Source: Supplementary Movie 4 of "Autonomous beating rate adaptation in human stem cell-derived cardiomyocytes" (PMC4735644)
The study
The authors make cardiomyocytes from human pluripotent stem cells, grown as three-dimensional clusters called embryoid bodies. From about day 20 these are placed in small bioreactors between carbon rods and, after 3 days, given electrical pulses (5 V/cm, 2 ms) continuously for 7 days at 0.5, 1 or 2 Hz, or left unstimulated. The authors test what this does to the cells' structure and contractile behaviour.

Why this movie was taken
It is the representative example from the 2 Hz group; companion movies show the other groups. By the methods, such videos were taken in phase contrast on an inverted microscope at 37 °C, at least 20 min after stimulation was stopped, so no pulses are applied during filming. Single greyscale view of one embryoid body; no fluorescent marker. Acquisition was at 15 or 30 frames per second; which applies here is not stated. No clock or scale bar is visible in the frames supplied. The line is probably hES02, but this is not stated for the movie.

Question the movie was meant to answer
With stimulation off, what movement, if any, does the embryoid body show, where, and with what timing and regularity?

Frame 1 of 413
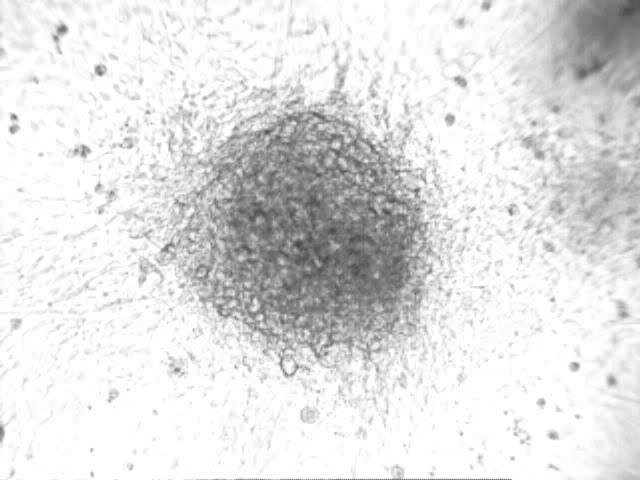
The embryoid body is a mound of human cardiac tissue derived from pluripotent stem cells, attached to its substrate and probably containing other cell types alongside cardiomyocytes. Its core is many cells thick and so blocks most of the light, while the thinner rim resolves into rounded cells or small vacuole-like spaces. Flattened, elongated cells spread radially from the rim as a sparse outgrowth; these are probably fibroblast-like or other non-muscle cells, though without a marker their identity and the location of the cardiomyocytes remain open.

In such cardiomyocytes generally, spontaneous depolarisation opens calcium channels, entering calcium triggers further release from the sarcoplasmic reticulum, and myosin pulls on actin until calcium is cleared. Gap junctions pass the impulse between cells, so a coupled cluster can twitch as one, at a rate set by its fastest pacemaking cells.

This tissue was paced at 2 Hz for a week and is now unpaced, so any beat must come from its own automaticity. The movie tests whether it beats, where, and how regularly. The cluster looks intact and anchored, with a few rounded, probably loose or dying cells around it, but one frame cannot show whether it is contracted or at rest.

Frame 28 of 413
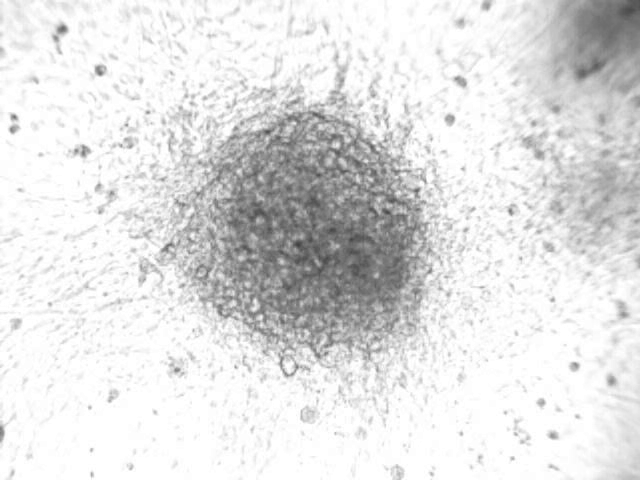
The embryoid body contracts once and relaxes, so its cardiomyocytes can generate a beat with no pulses applied. The tissue holds its resting shape up to frame 19. By frame 23 the rim has drawn inward by about 2–3% of the mound's radius and the core has darkened, and by frame 28 the mound is back almost exactly to its starting form. The surrounding outgrowth is tugged toward the mound at the same time, by roughly half as much as the rim near the mound and by almost nothing at the farthest margins. Motion that converges on the mound and fades outward means active shortening pulling on attached neighbours, not stage drift. The darkening probably reflects tissue bunching up and thickening, though a shift in focus could add to it.

Rim and core deform within the same short twitch, which suggests electrical coupling across much of the cluster, although passive cells may simply be dragged along, as the outgrowth probably is. The quick return fits calcium being cleared and myosin releasing actin, with the stretched matrix probably helping recoil. The whole cycle fits within about nine frames, at most 0.3 or 0.6 s depending on frame rate. One beat gives no rate or regularity.

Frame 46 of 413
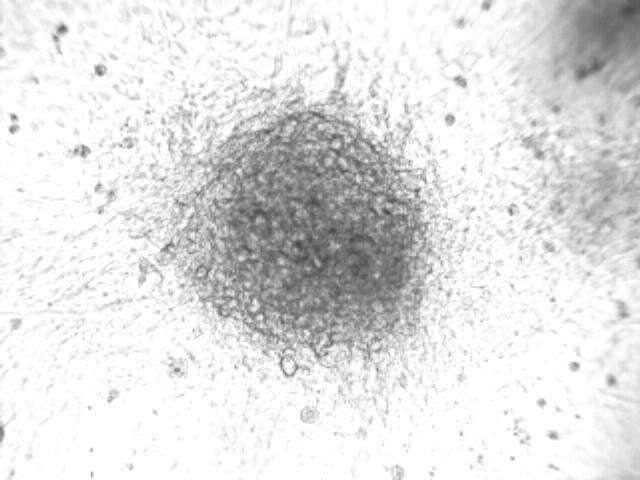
The embryoid body stays at rest after its beat, with no second contraction. Rim and core hold the same relaxed shape throughout, and no patch twitches visibly on its own. A beat like the first, lasting up to about nine frames, would be hard to miss here.

In a resting cluster, myosin is largely off actin because cytosolic calcium is low, while pacemaker-like cells drift slowly toward threshold through HCN ("funny") current and small calcium releases. That is probably happening here, but phase contrast shows neither voltage nor calcium.

At least 23 frames have passed since the tissue was seen contracted, about 0.8 s at 30 frames per second or 1.5 s at 15. At 2 Hz, beats would recur every 15 or 7.5 frames, so this cycle is already longer than the former pacing interval. The tissue is therefore not simply repeating the imposed rhythm here, though its own rate and regularity need further beats.

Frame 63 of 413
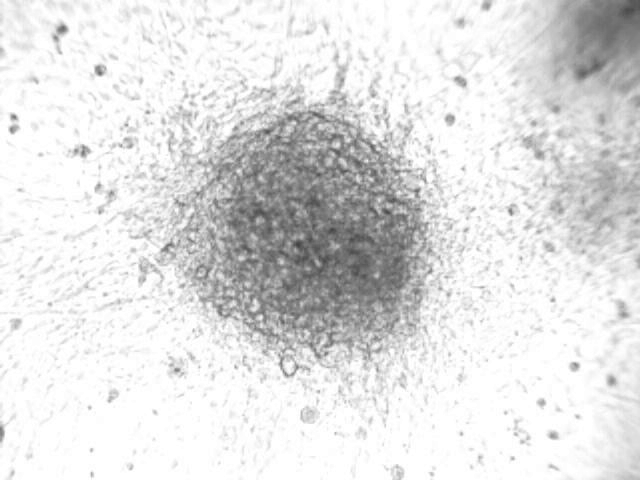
The embryoid body beats a second time, so its cardiomyocytes are firing repeatedly on their own. At frame 46 the tissue is at rest; by frame 49 the core has darkened and the rim has drawn in almost fully. At frame 52 it is about half relaxed, by frame 55 nearly relaxed, and it then stays quiet to frame 63. Full shortening thus takes three to four frames and recovery about five, a modest asymmetry expected if calcium is released in a burst and then pumped back more gradually. The outgrowth is again pulled toward the mound and let go with the same timing.

Rim and core deform together as before, which supports a shared, coupled impulse, though any spread across the mound is too fast for the frame spacing to show where it begins.

The two beats start about 26.5 frames apart, roughly 1.1 Hz at 30 frames per second or 0.57 Hz at 15, assuming real-time playback. Either is slower than the former 2 Hz pacing. One interval cannot establish regularity.

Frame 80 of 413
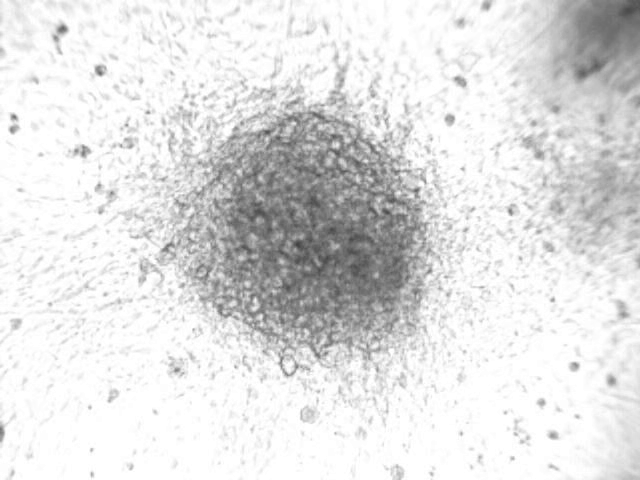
The embryoid body beats a third time, after an interval like the one before, so its automaticity now looks rhythmic. The tissue is at rest through frame 71; by frame 74 the rim has made more than half its inward movement and the core has darkened. At frame 77 it is at full shortening, and by frame 80 nearly relaxed. The twitch repeats the size and timing of the second beat, as expected if each impulse triggers a similar calcium release and reuptake.

The two intervals are about 26.5 and 27 frames, so the rhythm is steady to within a frame so far: 1.1 Hz at 30 frames per second or 0.56 Hz at 15. A dominant pacemaker group is probably resetting and driving the coupled cells each cycle. The same mound moves again and pulls the outgrowth with it, with no separate rhythm visible, but the pacemaker's location remains unresolved.

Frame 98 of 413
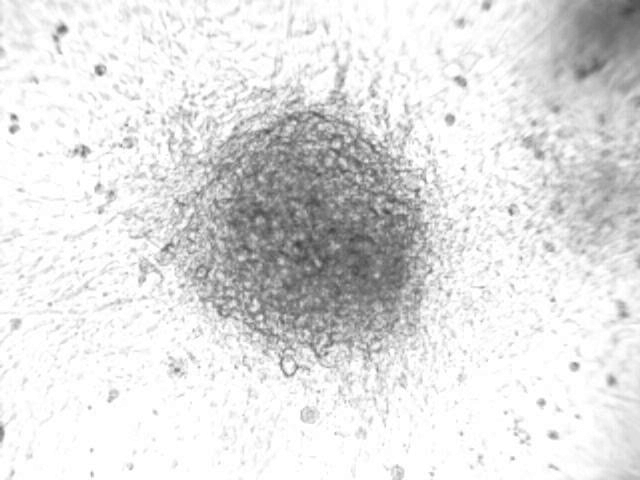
The embryoid body finishes relaxing from its third beat and then rests, in the diastolic part of its cycle. The last small recoil of the rim's rounded structures is all but over by about frame 83–86, a slow tail to a fast twitch, as expected if the final calcium is being cleared, the last myosin heads let go of actin and the stretched matrix settles. From then to frame 98, core and rim hold essentially the same shape each cycle returns to, so these beats leave no visible residual shortening.

No part of the mound twitches separately during this pause, which weakens the idea of several independently beating patches, although very small or deep movements could be missed. Pacemaker-like cells are probably depolarising toward threshold meanwhile, unseen here.

About 25 frames have passed since the third beat began, so this interval is already nearly as long as the two before it. If the rhythm is steady, the next beat is due within a few frames; a much longer wait would reveal irregularity.

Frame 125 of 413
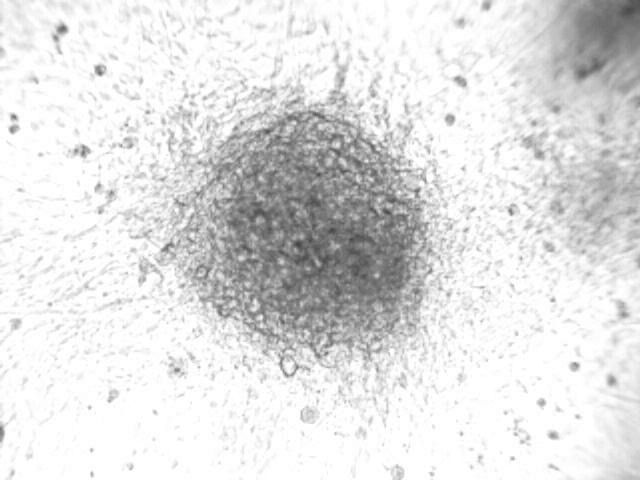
The embryoid body fires its fourth beat about when a steady rhythm predicted, so its own pacemaker keeps time with the pulses off. The mound is at rest at frame 98. By frame 103 the core has darkened and the rim's rounded structures have shifted and bunched. By frame 107 about two thirds of the shortening has been undone, and from frame 111 to 125 it rests in its usual shape.

The new interval is nearly 28 frames, against 26.5 and 27 before it, so the cycle is regular but not exact to the frame. Over three cycles the average is 27 frames, about 1.1 Hz at 30 frames per second or 0.56 Hz at 15. No beat is skipped or added.

Core and rim again deform together and recover similarly, drawing the attached outgrowth inward as they shorten. This is probably one dominant pacemaker region exciting coupled cardiomyocytes, with calcium cleared fully enough between beats to restore the same resting length.

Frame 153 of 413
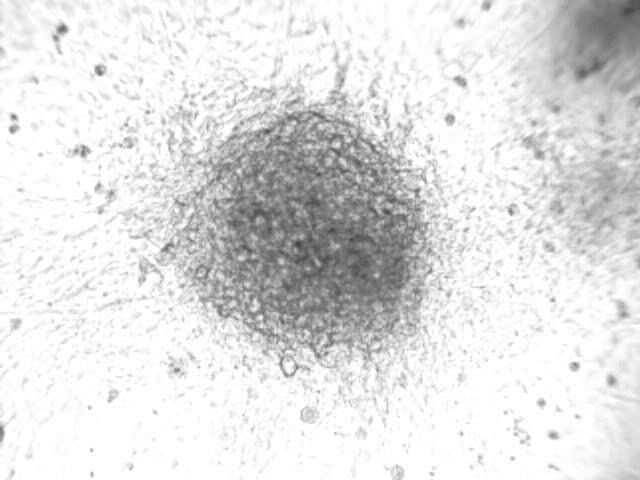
The embryoid body fires a fifth beat on schedule, so its unpaced pacemaker continues to run regularly. The mound is at rest at frame 125; by frame 130 the core has darkened and the rim's rounded structures have shifted. By frame 134 it is mostly relaxed, and it rests from about frame 139 to 153. Those rounded structures also look brighter and more distinct during shortening, so the mound probably moves vertically as well as inward, and core darkening should not be read as a measure of force.

The latest interval is 22–32 frames. A single fixed period of about 25.5–27.5 frames fits all five onsets, or 1.1–1.2 Hz at 30 frames per second and 0.55–0.6 Hz at 15. This is probably a stable pacemaker group resetting each cycle, though small beat-to-beat variation remains possible. The mound shows no extra twitch or residual shortening during the pause, consistent with orderly calcium clearance. A steady rhythm puts the next beat at or before about frame 158.

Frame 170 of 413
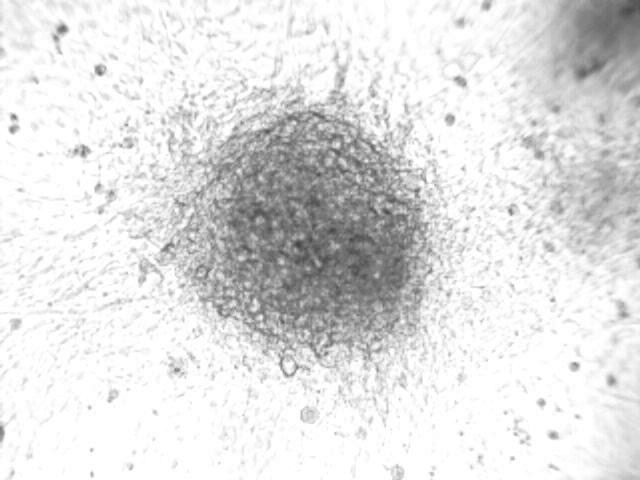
The embryoid body fires a sixth beat within the predicted window, so its unpaced pacemaker is still regular. The mound is at rest at frame 153; by frame 156 the core has darkened and the rim's rounded structures stand out brightly. At frame 159 it is still close to fully shortened, with a changed core pattern, so the peak falls between these two views, three to four frames after onset as in earlier beats. It is largely relaxed by frame 161, nearly at rest by 164, and quiet through 170.

The average cycle over all six onsets is 27 frames, or roughly 1.1 Hz at 30 frames per second and 0.56 Hz at 15, with single intervals between about 26.5 and 28. Probably the same pacemaker region captures the coupled cardiomyocytes each cycle, with calcium cleared well before the next impulse. The mound shows no separate twitch, though the site of initiation remains unresolved.

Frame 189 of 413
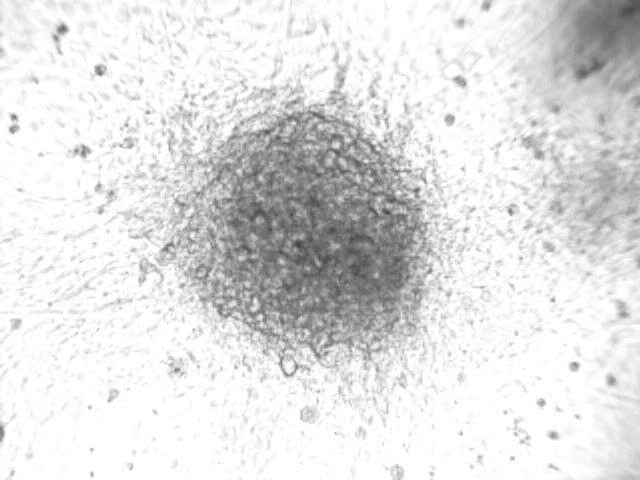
The embryoid body fires a seventh beat on time, so its unpaced pacemaker still delivers every expected impulse. The mound rests through frame 179. By frame 183 the core is clearly darker and the rim's rounded structures have shifted; at frame 186 it is just past full shortening, and by frame 189 it is nearly at rest.

The shortening is uneven: one side of the rim draws inward about twice as far as the opposite side, and the tissue converges on a nearly stationary patch within the core. Cardiomyocytes or anchorage to the substrate are probably unequally distributed, but this does not locate the pacemaker: the larger motion need not start the beat.

The average cycle over seven onsets is 27 frames, about 1.1 Hz at 30 frames per second or 0.56 Hz at 15. Slow drift in the pacemaker is small at most, and single intervals stay within about a frame of the average. The outgrowth is again tugged inward and released, and the mound shows no extra twitch.

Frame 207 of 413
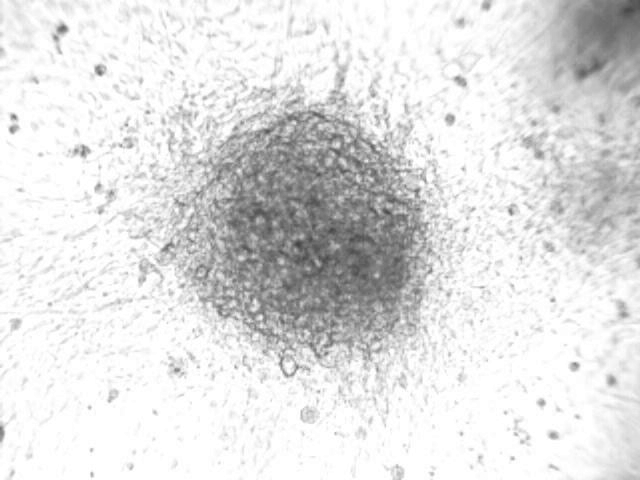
The embryoid body finishes relaxing from its seventh beat and stays in diastole. Any remaining recoil is over by about frame 192, and from then to frame 207 the core and the rim's rounded structures hold the usual resting shape. Low cytosolic calcium probably keeps myosin off actin while pacemaker cells drift toward threshold, though neither is visible here. No patch twitches on its own, so the cluster still behaves as one coupled unit.

The tissue is visibly deformed for only about the first third of each cycle, leaving a long pause in which calcium can be cleared and the resting length restored. Its slow rate therefore reflects when the pacemaker next fires, probably not slow relaxation.

About 25 frames have passed since the seventh onset, so the eighth beat is not late. Intervals so far have run from about 26.5 to 28 frames, so the next should begin by about frame 210.

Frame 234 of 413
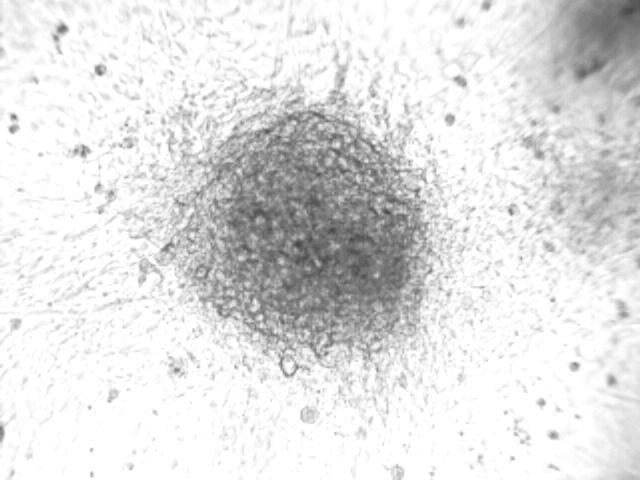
The embryoid body fires an eighth beat at about the predicted time, so the unpaced pacemaker has still not missed or added an impulse. The mound is at rest at frame 207; by frame 211 the core is patchily darker and the rim's rounded structures stand out brightly. By frame 216 it is a little over half relaxed, with the core still deformed, and from about frame 221 to 234 it rests.

The dark patches within the core fade and the fine landmarks around them return to their places. The tissue therefore shortens and recoils elastically, without cells visibly rearranging or anchorage slipping. This restored resting shape fits calcium being cleared fully each cycle, probably by SERCA and sodium–calcium exchange, neither of which is visible here.

This interval, about 28.5 frames, is the longest so far, roughly a frame and a half above the earlier average. The pacemaker therefore wanders slightly from beat to beat. Over eight onsets the cycle still averages about 27 frames: 1.1 Hz at 30 frames per second, or 0.55 Hz at 15. The next beat should begin by about frame 239.

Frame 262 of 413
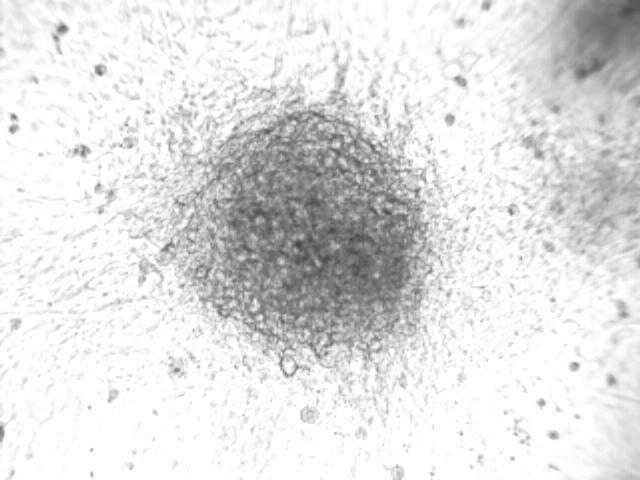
The embryoid body fires a ninth beat on schedule, so its automaticity continues without a visible pause or extra impulse. The mound is at rest at frame 234; by frame 239 its core is patchily darker and the rim's rounded structures are displaced and brighter. At frame 243 the core is still blurred and only partly recovered, by frame 248 it is essentially relaxed, and it stays in diastole through frame 262.

In other cardiac tissue, fast pacing can briefly suppress the native pacemaker, an effect attributed partly to outward current from the sodium–potassium pump (PMC4332283). Filming began at least 20 minutes after pacing stopped, and this steady firing shows no continuing block or warm-up in rate. Whether pacing changed the rate itself needs the unstimulated group.

The latest interval is about 27 frames, close to the average of 27.2 over nine onsets, still about 1.1 Hz at 30 frames per second or 0.55 Hz at 15. The long interval before it therefore did not begin a lasting slowing. The next beat should begin by about frame 266.

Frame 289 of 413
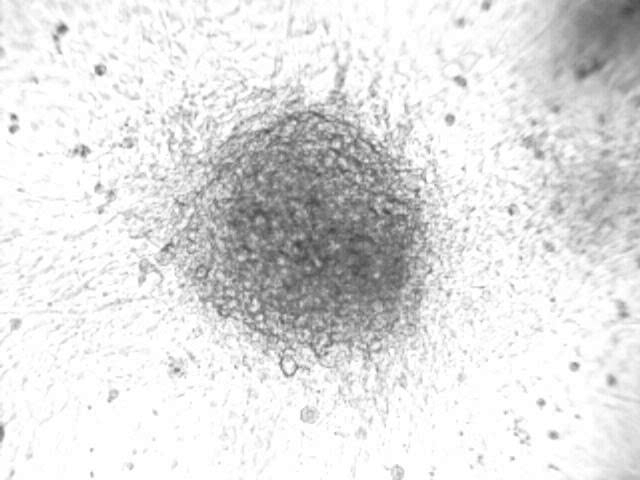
The embryoid body fires a tenth beat on schedule, so its pacemaker again captures the coupled cardiomyocytes without outside pulses. The mound is at rest at frame 262; by frame 267 the core is patchily darker and the rim's rounded structures are brighter and displaced. At frame 271 about a third of the shortening remains, and from about frame 275 to 289 it rests.

Every cycle so far has produced a clear, whole-mound twitch, and the peak inward movement of the rim differs by only about 2% among the ten beats, with no alternation between strong and weak ones. In other cardiac tissue, such alternation can arise when calcium release or store refilling has not fully recovered between beats. The long diastole here probably allows the sarcoplasmic reticulum to reload each time.

The latest interval is 27–28 frames and the average over ten onsets 27.2. The next beat should begin by about frame 293.

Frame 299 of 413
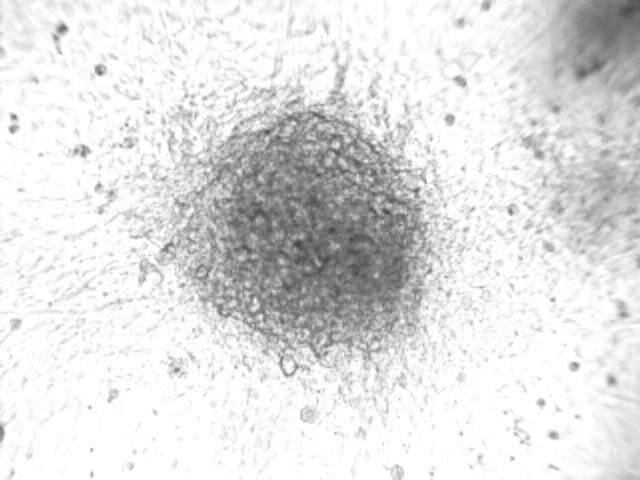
The embryoid body fires an eleventh beat on schedule, and the closely spaced views resolve the twitch better. The mound is at rest at frame 291. By frame 292 one part of the rim has begun to draw inward and the core is blurring, and by frame 294 the core is patchily dark across its width. Shortening peaks around frame 295, persists at 296, eases by 297, and is nearly gone by 299.

The largest deformation thus comes three to four frames after onset, and recovery takes about as long or slightly longer. This fits synchronised calcium release followed by somewhat slower reuptake and cross-bridge detachment, although elastic recoil also shapes the return. One side of the mound moves about a frame before the other, but bodies in the companion movies show a similar delay in the same direction, as line-by-line camera read-out would produce. The order therefore does not locate the pacemaker or show the impulse spreading.

The average over eleven onsets is 27.3 frames: about 1.1 Hz at 30 frames per second or 0.55 Hz at 15. The next beat should begin around frame 319.

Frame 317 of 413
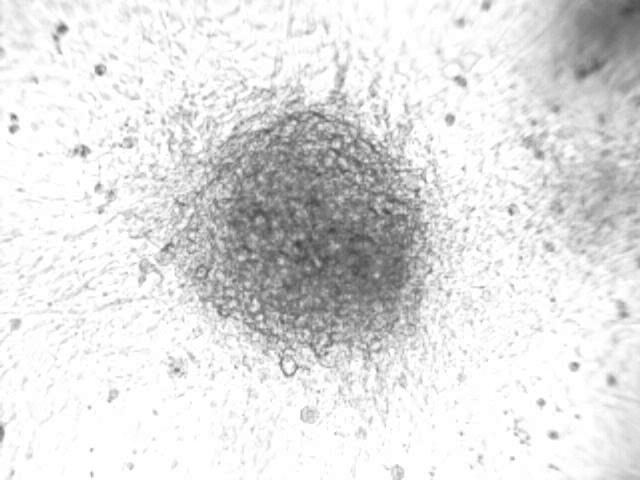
The embryoid body completes its recoil from the eleventh beat and stays in diastole, so its unpaced rhythm again includes a long quiet phase. The last slight deformation of the core is gone by about frame 302, and from then to frame 317 the core and the rim's rounded structures hold the usual resting shape. With the start and end of this beat closely bracketed, the visible twitch lasts roughly 8–11 frames of a 27-frame cycle.

No part of the mound moves early, even late in the pause when pacemaker cells are probably nearing threshold. That argues against competing pacemakers producing local beats, or calcium leaks large enough to move tissue, though small or deep events would escape phase contrast.

About 25–26 frames have passed since the eleventh onset, so the absence of a twelfth beat is expected and does not narrow the period further. A beat at frame 318–319 would support the regular rhythm; a clear delay would challenge it.

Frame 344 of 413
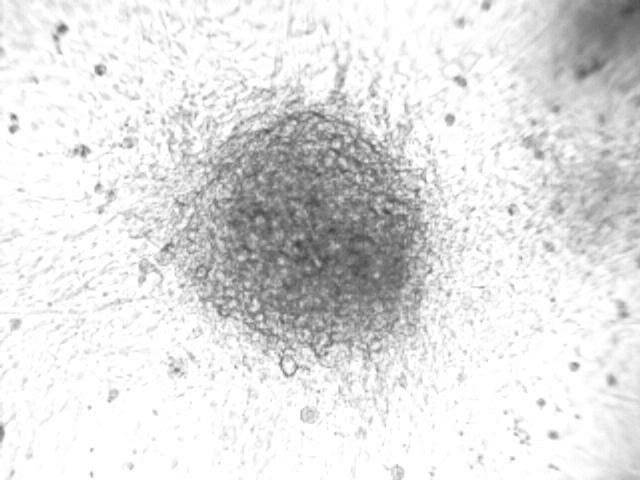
The embryoid body fires its twelfth beat on schedule, so the regular unpaced rhythm passes the test set in the last note. The mound is at rest at frame 317. By frame 321 the core is patchily dark and the rim's rounded structures are brighter and displaced; about a third of the shortening remains at frame 326, and from about frame 331 to 344 it rests.

The repeated silence also bears on how the rhythm arises. A re-entrant wave, circling continuously through the muscle, would keep some tissue active throughout each cycle, yet the whole mound is still for most of it. This favours focal automaticity, probably one pacemaker region discharging and then drifting back to threshold, although electrical activity without visible motion cannot be excluded.

The latest interval is close to 28 frames and the average over twelve onsets 27.3, so the pacemaker continues to vary by about a frame around a steady mean. The next beat should begin around frame 345–347.

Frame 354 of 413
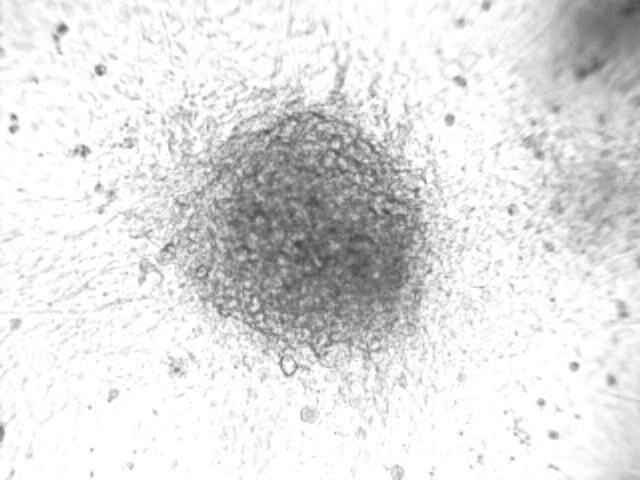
The embryoid body fires its thirteenth beat on schedule, so its unpaced pacemaker again passes the timing test. The mound is at rest at frame 346. By frame 347 part of the rim has begun to draw in and the core is blurring; by frame 349 the core is patchily dark. Deformation is full near 350–351, eases by 352 and is nearly gone by 354.

This repeats the sequence resolved in the eleventh beat almost frame for frame, in size as well as timing. Such repetition suggests that each impulse recruits the cardiomyocytes in much the same way and works against the same tissue stiffness and anchorage. It probably reflects one constant driving site, but the apparent order of movement across the mound would also repeat if set by camera read-out, so the site stays unresolved.

The average over thirteen onsets is 27.3 frames: about 1.1 Hz at 30 frames per second or 0.55 Hz at 15. The next beat should begin around frame 374.

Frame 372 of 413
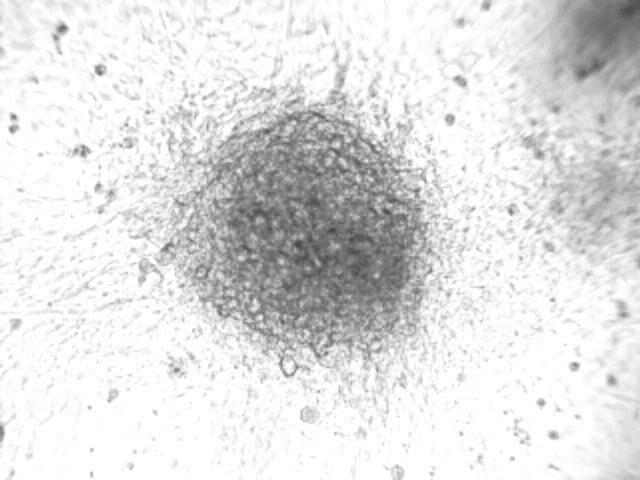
The embryoid body finishes recoiling from its thirteenth beat and returns to diastole, as expected at this point in its cycle. Any last deformation is gone by about frame 357, and core and rim then hold their resting shape through frame 372. Myosin is probably mostly off actin again while pacemaker cells drift toward threshold, though neither can be seen.

The quiet after relaxation is informative for tissue paced quickly for a week. In other cardiac muscle, rapid pacing can overload cells with calcium, and the overfilled stores may then release spontaneously, causing small after-contractions. No such movement follows this beat, so calcium handling is probably stable at this slow intrinsic rate, although events too small to move the mound would be missed.

About 25 frames have passed since the thirteenth onset, so the absence of a fourteenth beat is not a delay and does not narrow the period. A beat at about frame 374 would continue the rhythm.

